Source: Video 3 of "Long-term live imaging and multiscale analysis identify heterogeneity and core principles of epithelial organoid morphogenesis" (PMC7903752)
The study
The authors film whole cultures of mouse pancreas organoids and human bile-duct-cancer (cholangiocarcinoma) organoids by light sheet and bright-field microscopy, to describe how cells and organoids behave from the single cell to the whole culture. These organoids can form hollow structures: an epithelial monolayer around a fluid-filled lumen.

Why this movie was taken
It is part of the descriptive light sheet imaging, following neighbouring human cholangiocarcinoma organoids, without drug treatment, in matrix inside a thin plastic-foil cuvette. Green is LifeAct-mCherry (F-actin cytoskeleton); red is H2B-eGFP (nuclei); both are display colours. It is a single-panel 3D volume rendering in a bounding box with axes in µm (labels every 40 µm). The box orientation differs between the first and last frames, so changes of viewpoint must be separated from real movement. The excerpt covers 12 h of a 5-day recording, one stack every 30 min. The printed clock (00:00 to 00:47) appears to be playback time, not real time.

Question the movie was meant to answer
What happens to the epithelial layers and lumens of two neighbouring organoids over time, if anything?

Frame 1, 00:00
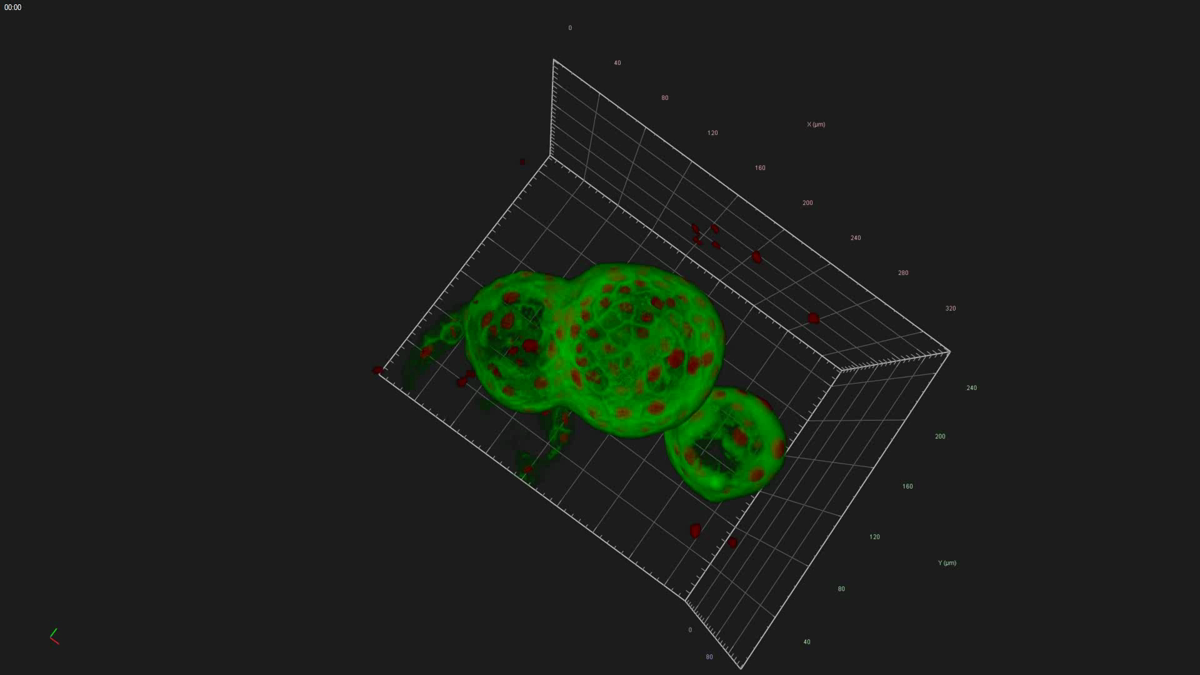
These are human bile-duct-cancer organoids, in which cells bound by junctions form an epithelial monolayer around a fluid-filled lumen. In such cysts, ion transport typically draws water into the lumen, and the resulting pressure stretches the wall against cortical actin and junctional tension. LifeAct reports that F-actin and H2B the nuclei, so the recording can test whether neighbouring epithelia stay separate, or join their walls and then their lumens.

At the start, a large organoid, roughly 120 to 160 µm across depending on its depth in the box, and a smaller one already share a broad waist, while a third touches the large one over a narrow contact. F-actin outlines polygonal cells, with nuclei spaced through the wall, as expected of a monolayer under tension. The dark interiors of the smaller and third organoids fit lumens, seen where the near wall is thin or missing from the rendered volume.

F-actin signal and nuclei are dense at the waist. This could be two apposed epithelia separating the lumens, or one continuous wall seen edge-on; this view cannot show whether the lumens connect. Elongated, weakly labelled cell strands lie beside the smaller organoid and the waist, and isolated nuclei without visible F-actin are probably dead or shed cells.

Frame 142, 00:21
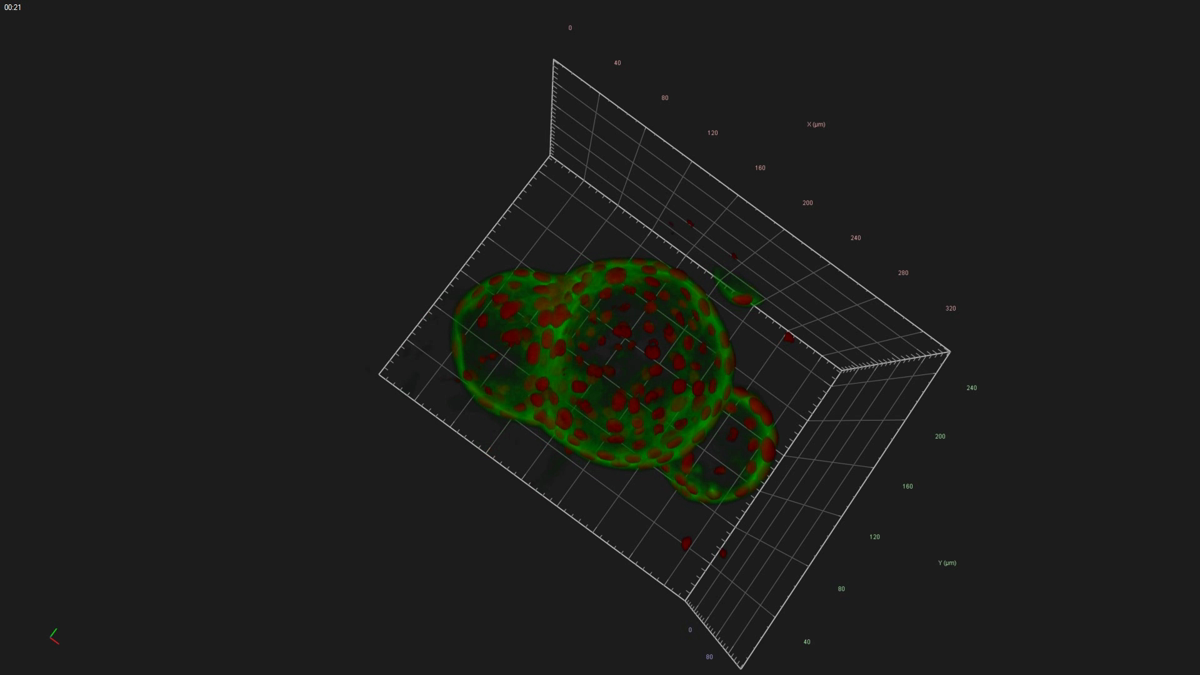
The two joined organoids first swell and then round up into one ovoid body. Up to clock 00:16 both keep their domes, and the pair lengthens by about 10% with the waist still notched, as expected of luminal filling. From then to 00:47 the waist fills in while the pair shortens by several per cent and broadens, as expected when cortical tension and luminal pressure act on a shared outer epithelium. Ragged F-actin strands cross the former boundary during this phase, possibly a partition breaking down, though I can't see an opening form. The third organoid keeps its own lumen and only touches the pair, while a fourth expands into the imaged volume.

The waist then returns, but this is not the organoids separating again. The printed clock turns back at 00:47 and reaches 00:21, isolated nuclei go back to nearly their earlier positions and the fourth organoid shrinks to a sliver, so the sequence is replayed backward, rendered more transparently. In this view a band of F-actin and crowded nuclei lies between two dark lumens, favouring a partition at this earlier stage, though a ring-shaped constriction could look the same.

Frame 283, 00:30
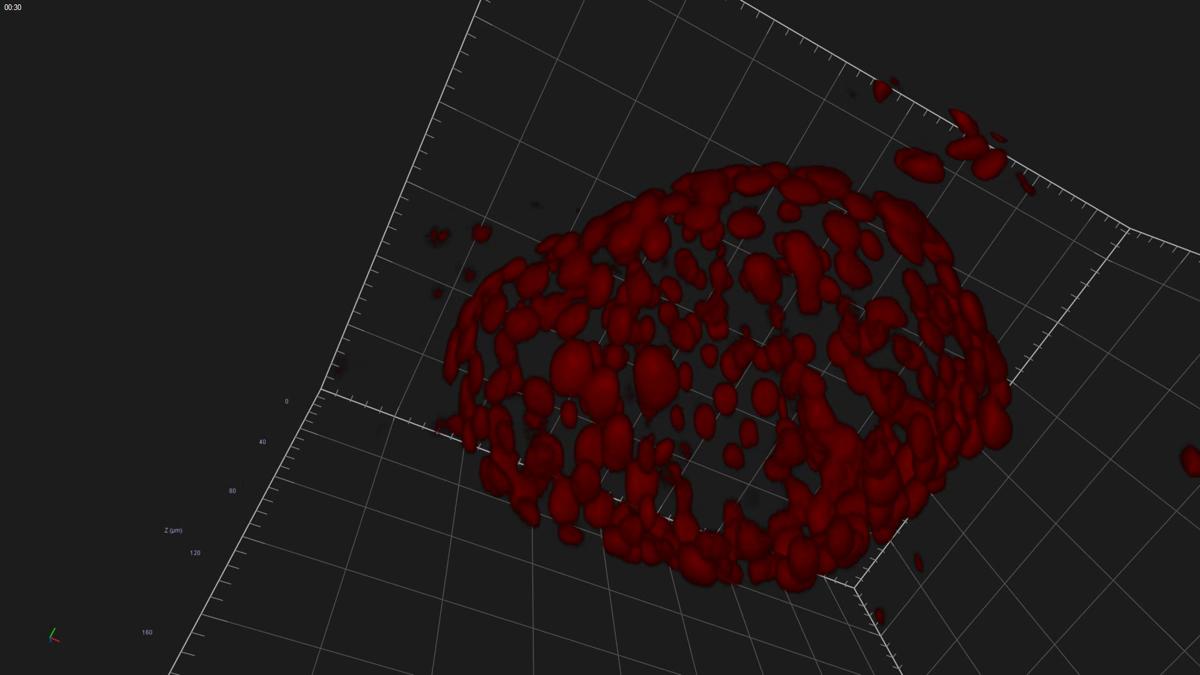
The two joined epithelia again merge into one outer wall, and the nuclei now suggest that the partition between them is being lost. Early on, a crowded sheet of H2B-labelled nuclei spans the waist, which strengthens the earlier reading of a partition over a simple constriction. Later that sheet thins to a narrower band. By now I can't trace it across the pair, and nuclei are spaced along a smooth, ovoid shell.

Probably the apposed walls open and their cells are drawn into the shared epithelium as tension rounds it, joining the two lumens. Turning and enlargement of the view contribute to the apparent change, and no opening can be pinpointed. Irregular H2B fragments inside the large organoid could be dying cells, but they don't show that death opens the partition.

Crowded nuclei at the opposite end probably mark the contact with the third organoid, now seen nearly in line. LifeAct is no longer displayed, so its disappearance does not mean actin loss.

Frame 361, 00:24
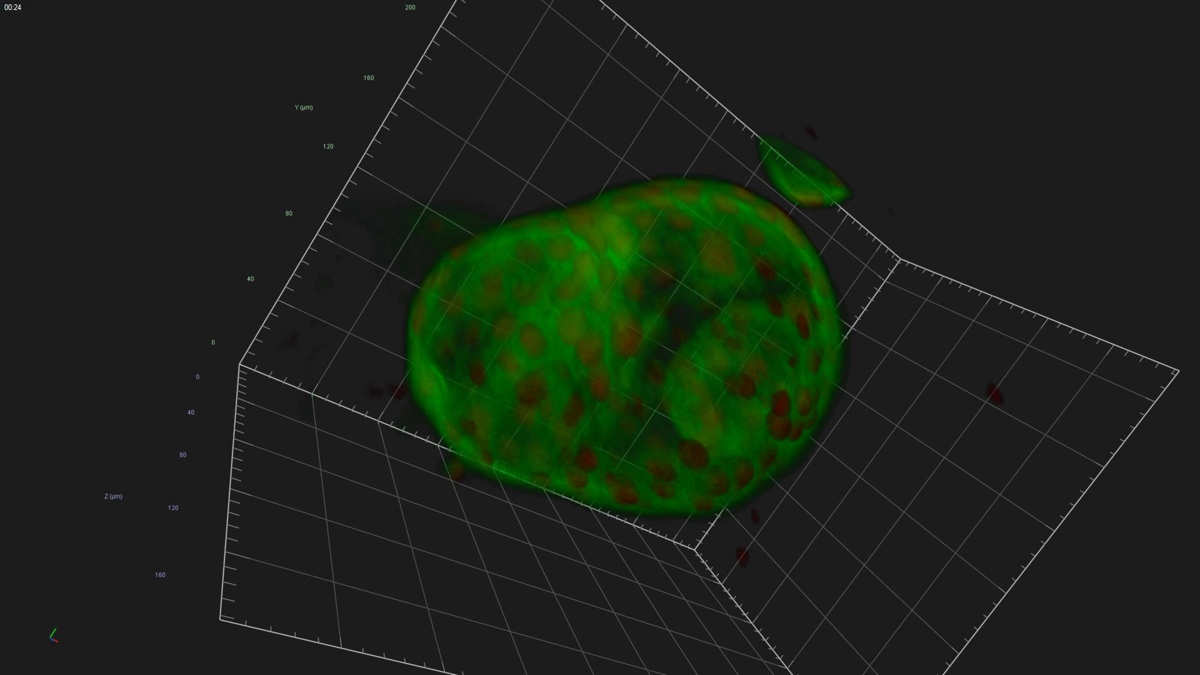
The joined organoids first continue to round up, from an ovoid toward a nearly spherical epithelial shell, and no sheet of H2B-labelled nuclei reappears across them. The fourth organoid grows into the imaged volume, its nuclei increasing and coming close to the shell, though nothing shows that its wall fuses.

The return of a shallow notch is not biological re-separation: the printed clock climbs to 00:46, then runs back to 00:24, and the fourth organoid shrinks to a sliver again. The clock therefore follows recording position, not playback time.

LifeAct, displayed again, shows this intermediate stage: a continuous outer wall, with an F-actin-rich band running inward from the notch. This is probably a partition remnant whose cells later join the shell, possibly through actomyosin tension and luminal pressure. Its full extent, and any opening, remain unresolved. The rounded F-actin patch at the opposite end is probably the third organoid's contact seen face-on.

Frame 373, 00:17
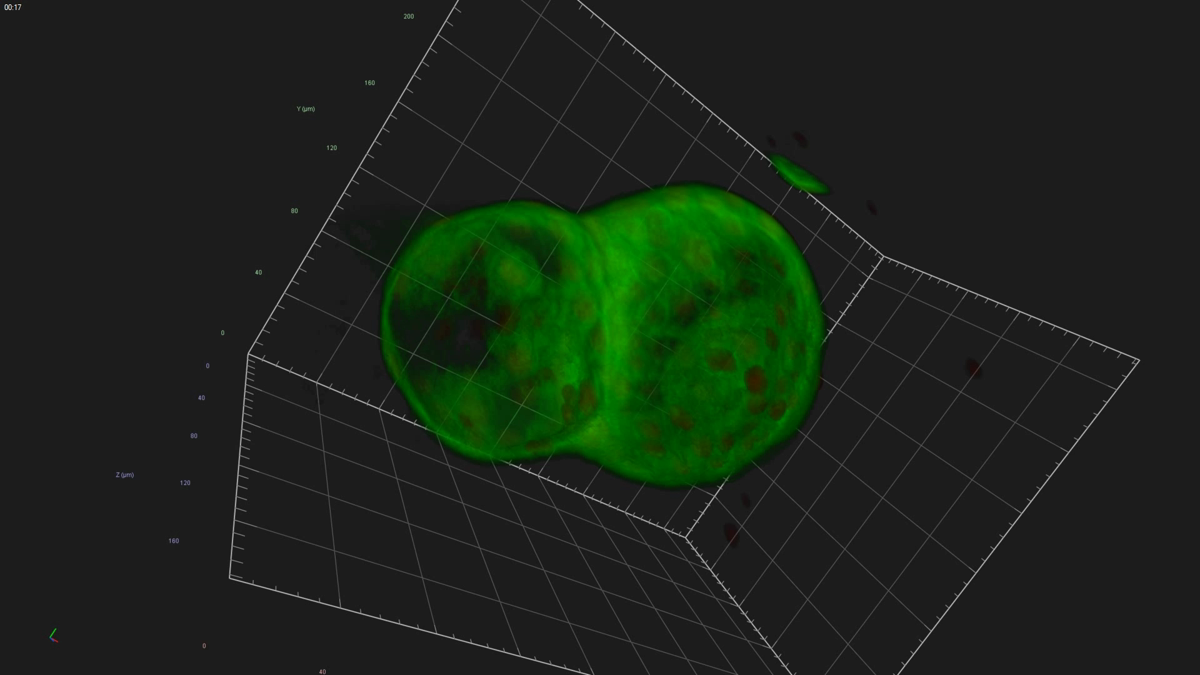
The clock keeps running backward, so read in reverse this interval shows how the two epithelia go from distinct domes to one shared wall. At 00:17 the smaller and larger organoids meet at a waist notched on both sides, and an F-actin-rich band runs from notch to notch. Near one notch the band looks double, as two apposed monolayers would. By 00:24 the opposite notch has filled in and its end of the band is no longer distinct, while F-actin persists inward from the remaining notch. This supports the earlier reading of that band as a partition remnant, and suggests that the junction remodels from one side.

Overall length barely changes, so the waist fills rather than the pair stretching. Cells at the junction are probably being pulled into the outer shell by cortical tension and luminal pressure. A tilted ring of constricted wall could still look like a band, and I can't see an opening. Irregular H2B clumps beside the band at 00:17 could be dying or crowded cells.

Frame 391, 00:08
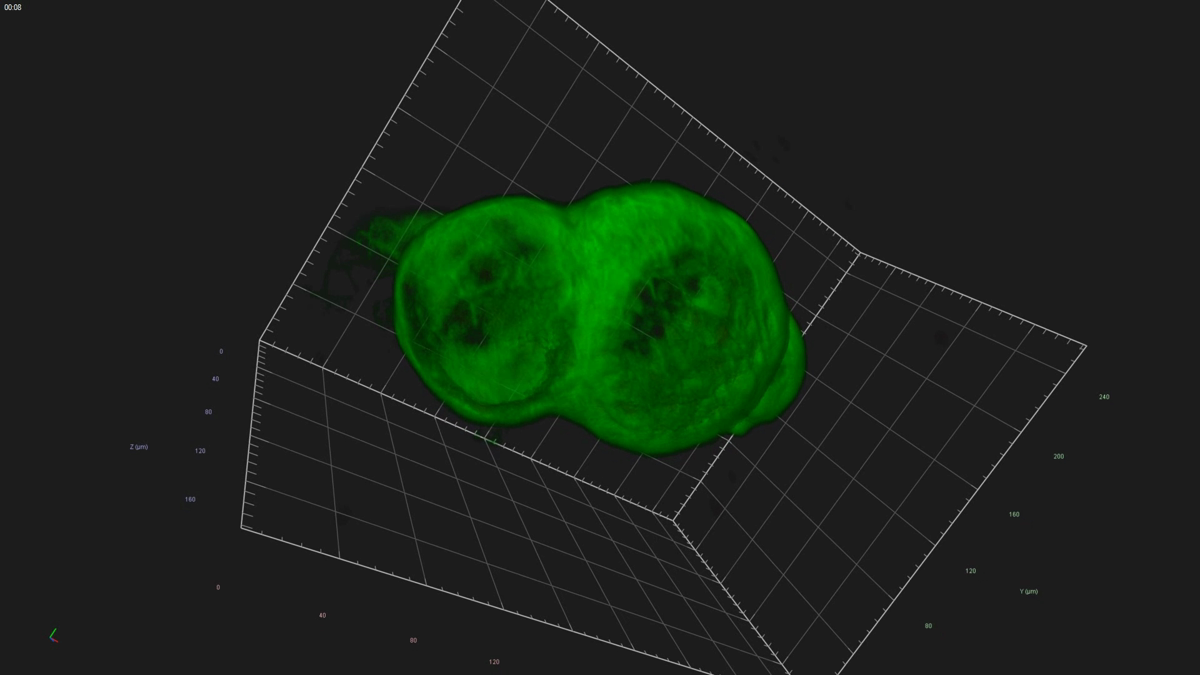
The two organoids are still in the stage before their outer walls round up together. Read in forward time, from 00:08 to 00:17, both epithelial domes persist, and the waist stays notched on both sides, at about three-quarters of the large organoid's width. Against the box scale, the pair enlarges by perhaps 5%, in keeping with slow fluid secretion into the lumens, though viewpoint could explain this. The waist therefore fills mainly after 00:17, suggesting that the walls adhere well before they remodel.

LifeAct shows a broad F-actin-rich collar at the waist at 00:08, where the two walls join, probably reinforcing the junction against luminal pressure. The more opaque rendering mostly shows the surface, so it cannot test for an internal partition. The third organoid caps the far end of the large one behind a clear crease, supporting contact without fusion; the turning view probably exposes it. H2B fades everywhere together, a display change rather than nuclear loss.

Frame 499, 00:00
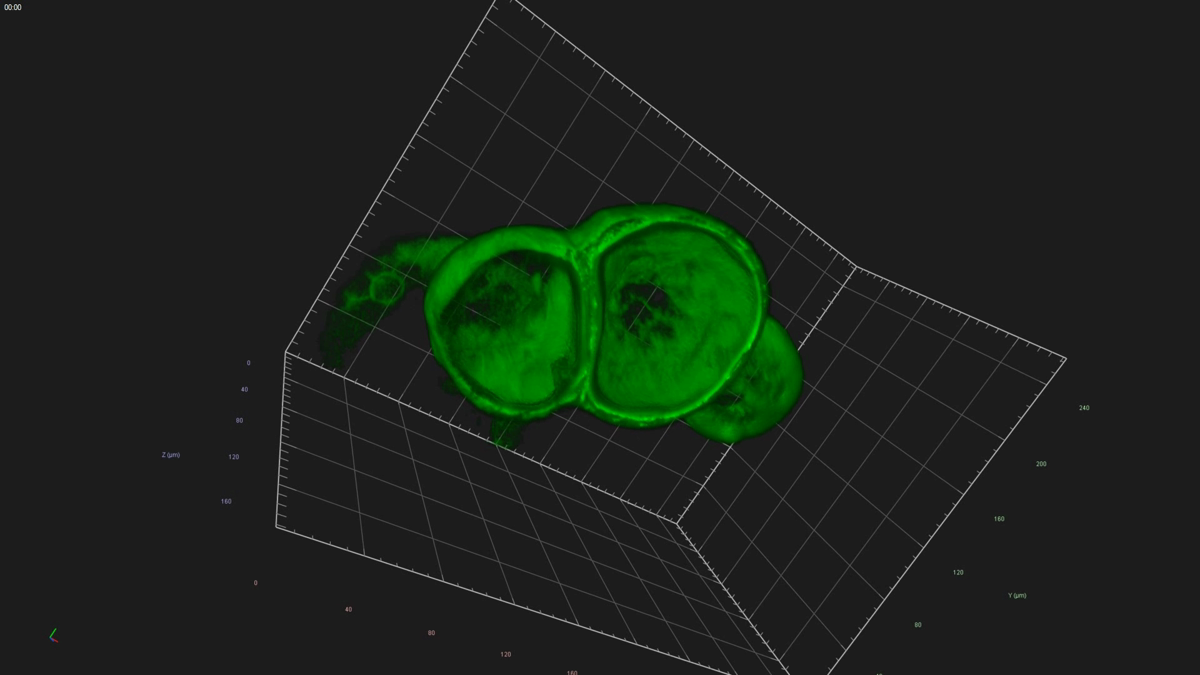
At the earliest time point, the two organoids are joined but still hold separate lumens. The clock has run back to 00:00, and a virtual cut now removes the near walls, so their apparent opening is not rupture. An F-actin-rich septum spans the waist from notch to notch and widens where it meets each outer wall. Its layered actin signal suggests two epithelia pressed together, each facing its own lumen. This settles the earlier doubt at the start: a partition exists, not merely a constriction, though an opening outside this plane remains possible.

The septum is nearly flat, which would fit similar fluid pressures on both sides. Read forward to 00:08, the pair enlarges by roughly 8% against the box, supporting luminal filling before the waist remodels. The neighbouring strand, whose cells have F-actin outlines, becomes fainter and less extensive, perhaps by retracting. The third organoid remains a distinct dome touching the larger one.

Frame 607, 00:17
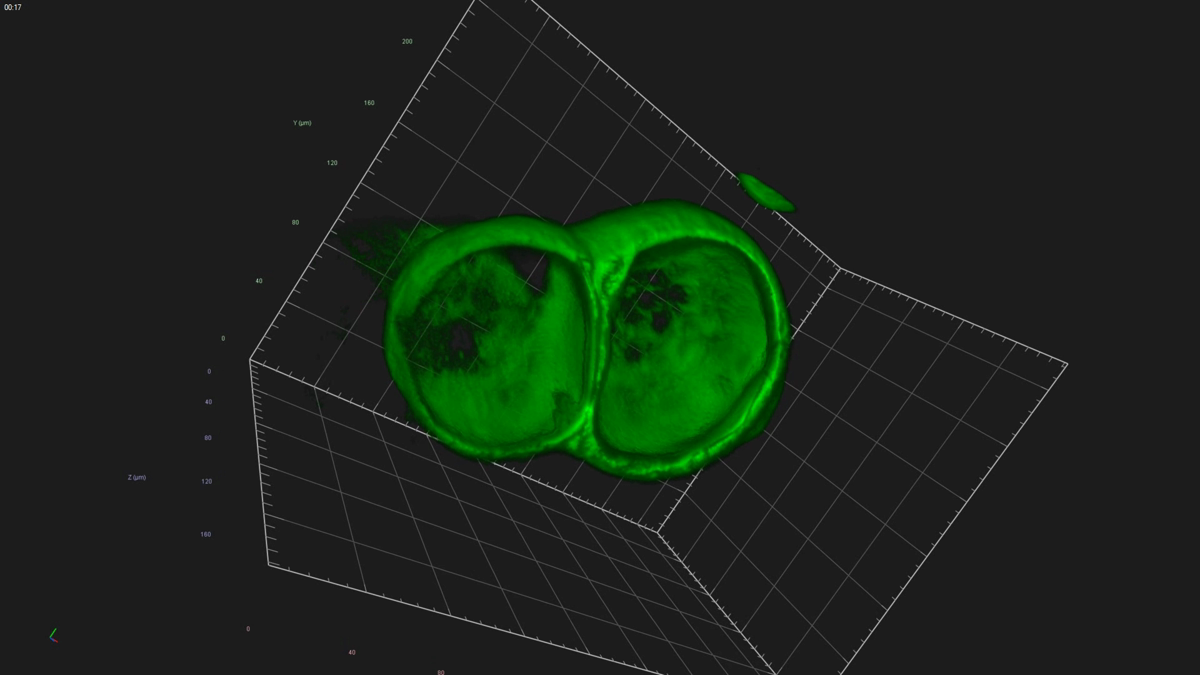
Playback now runs forward, and both lumens expand while the septum between them stays intact in this cut. The view holds steady for most of the interval, and against the fixed box each organoid widens, the smaller by about 20% and the larger by nearly 10%. Luminal filling is therefore real growth, removing the earlier doubt that viewpoint explained it. Fluid secretion into closed lumens is the likely driver.

The septum lengthens with the outer walls, so its cells are probably stretched too. By 00:17 it bows slightly toward the larger organoid, perhaps from higher pressure in the smaller lumen, though a tilted cut could do this. F-actin-rich wedges persist where it meets the outer walls, probably bearing tension. Adhesion thus precedes any loss of the partition. Dark patches in the far walls are probably weak signal, not ruptures.

The strand beside the smaller organoid keeps receding, and the expanding large organoid increasingly hides the third, with no evidence that they fuse.

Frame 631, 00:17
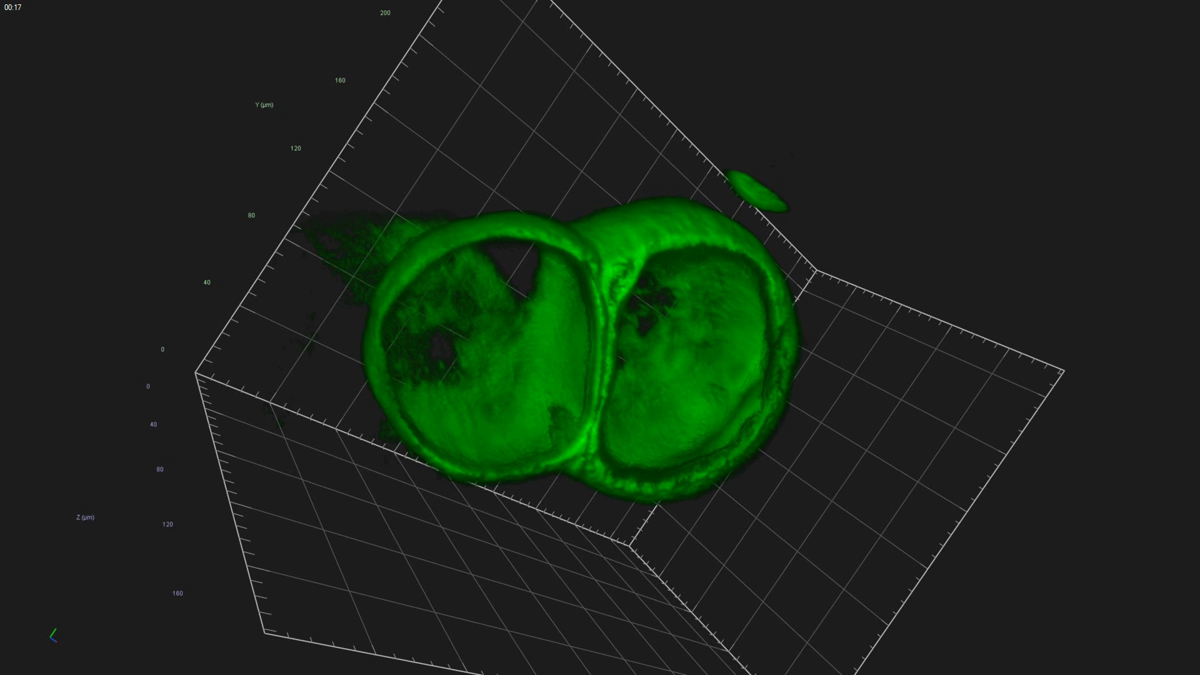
The organoids don't change here: the clock stays at 00:17 while the view turns and moves closer, so their apparent enlargement is not further luminal filling. What the turn adds is a second angle on the partition. The septum still runs unbroken from notch to notch along the cut, and part of its face is visible as a curved sheet deep in the smaller lumen. That confirms a wall with depth between two lumens.

Two F-actin lines run along much of the septum, as expected of two apposed monolayers, each with its own actin cortex. Its slight bow toward the larger organoid persists, making a purely tilted cut less likely, though a pressure difference remains a guess. At one notch, the F-actin-rich wedge has a mottled interior, perhaps cells crowded where three walls meet.

A dim patch near the other notch could be a thinner region or just weak signal; it doesn't establish an opening. The gap in the smaller organoid's far wall widens only with the view, so it isn't rupture.

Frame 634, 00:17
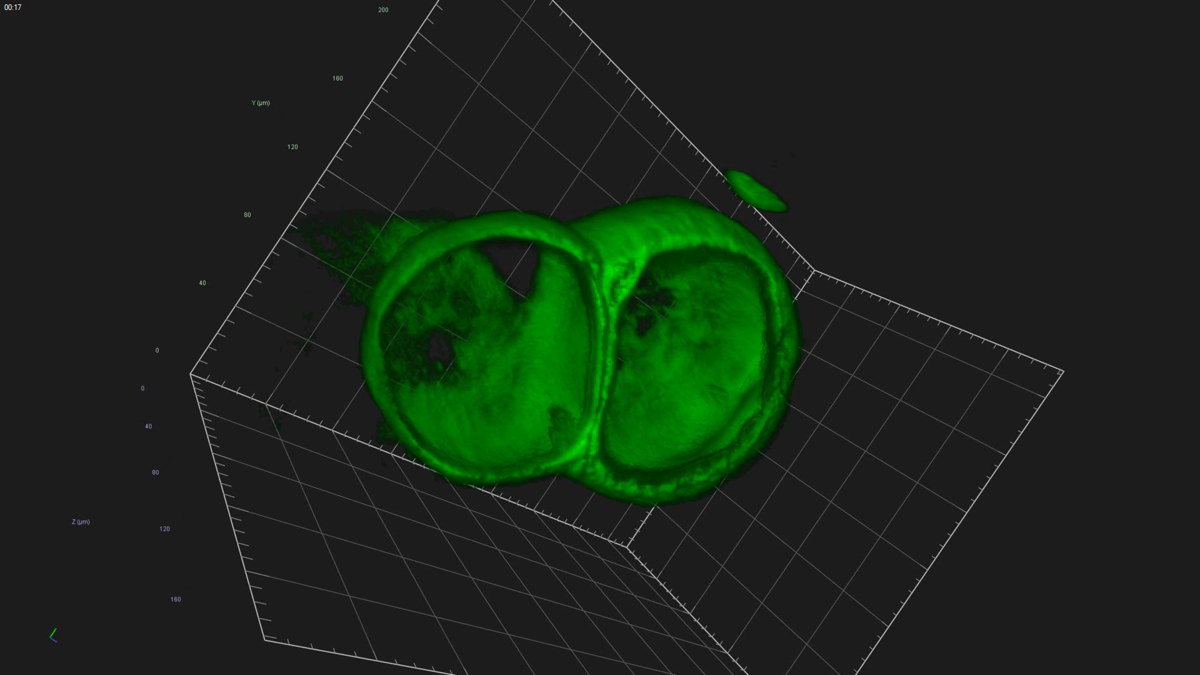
The two organoids don't visibly change here: the clock is still held at 00:17 and the view shifts only slightly, so this is the same biological moment. Each epithelium still encloses its own lumen, and the paired F-actin lines of the septum run from notch to notch, as expected of two apposed monolayers.

If the clock tracks recording position, the walls are still partitioned in this cut about a third of the way through the sequence. That supports adhesion well before any loss of the septum, though an opening outside the cut remains possible. The dim, ragged patch near one notch keeps its outline, but a held time point can't show whether it is a thinning site. Only later time points can test whether the septum gives way there, or at the F-actin-rich wedge at the other notch.

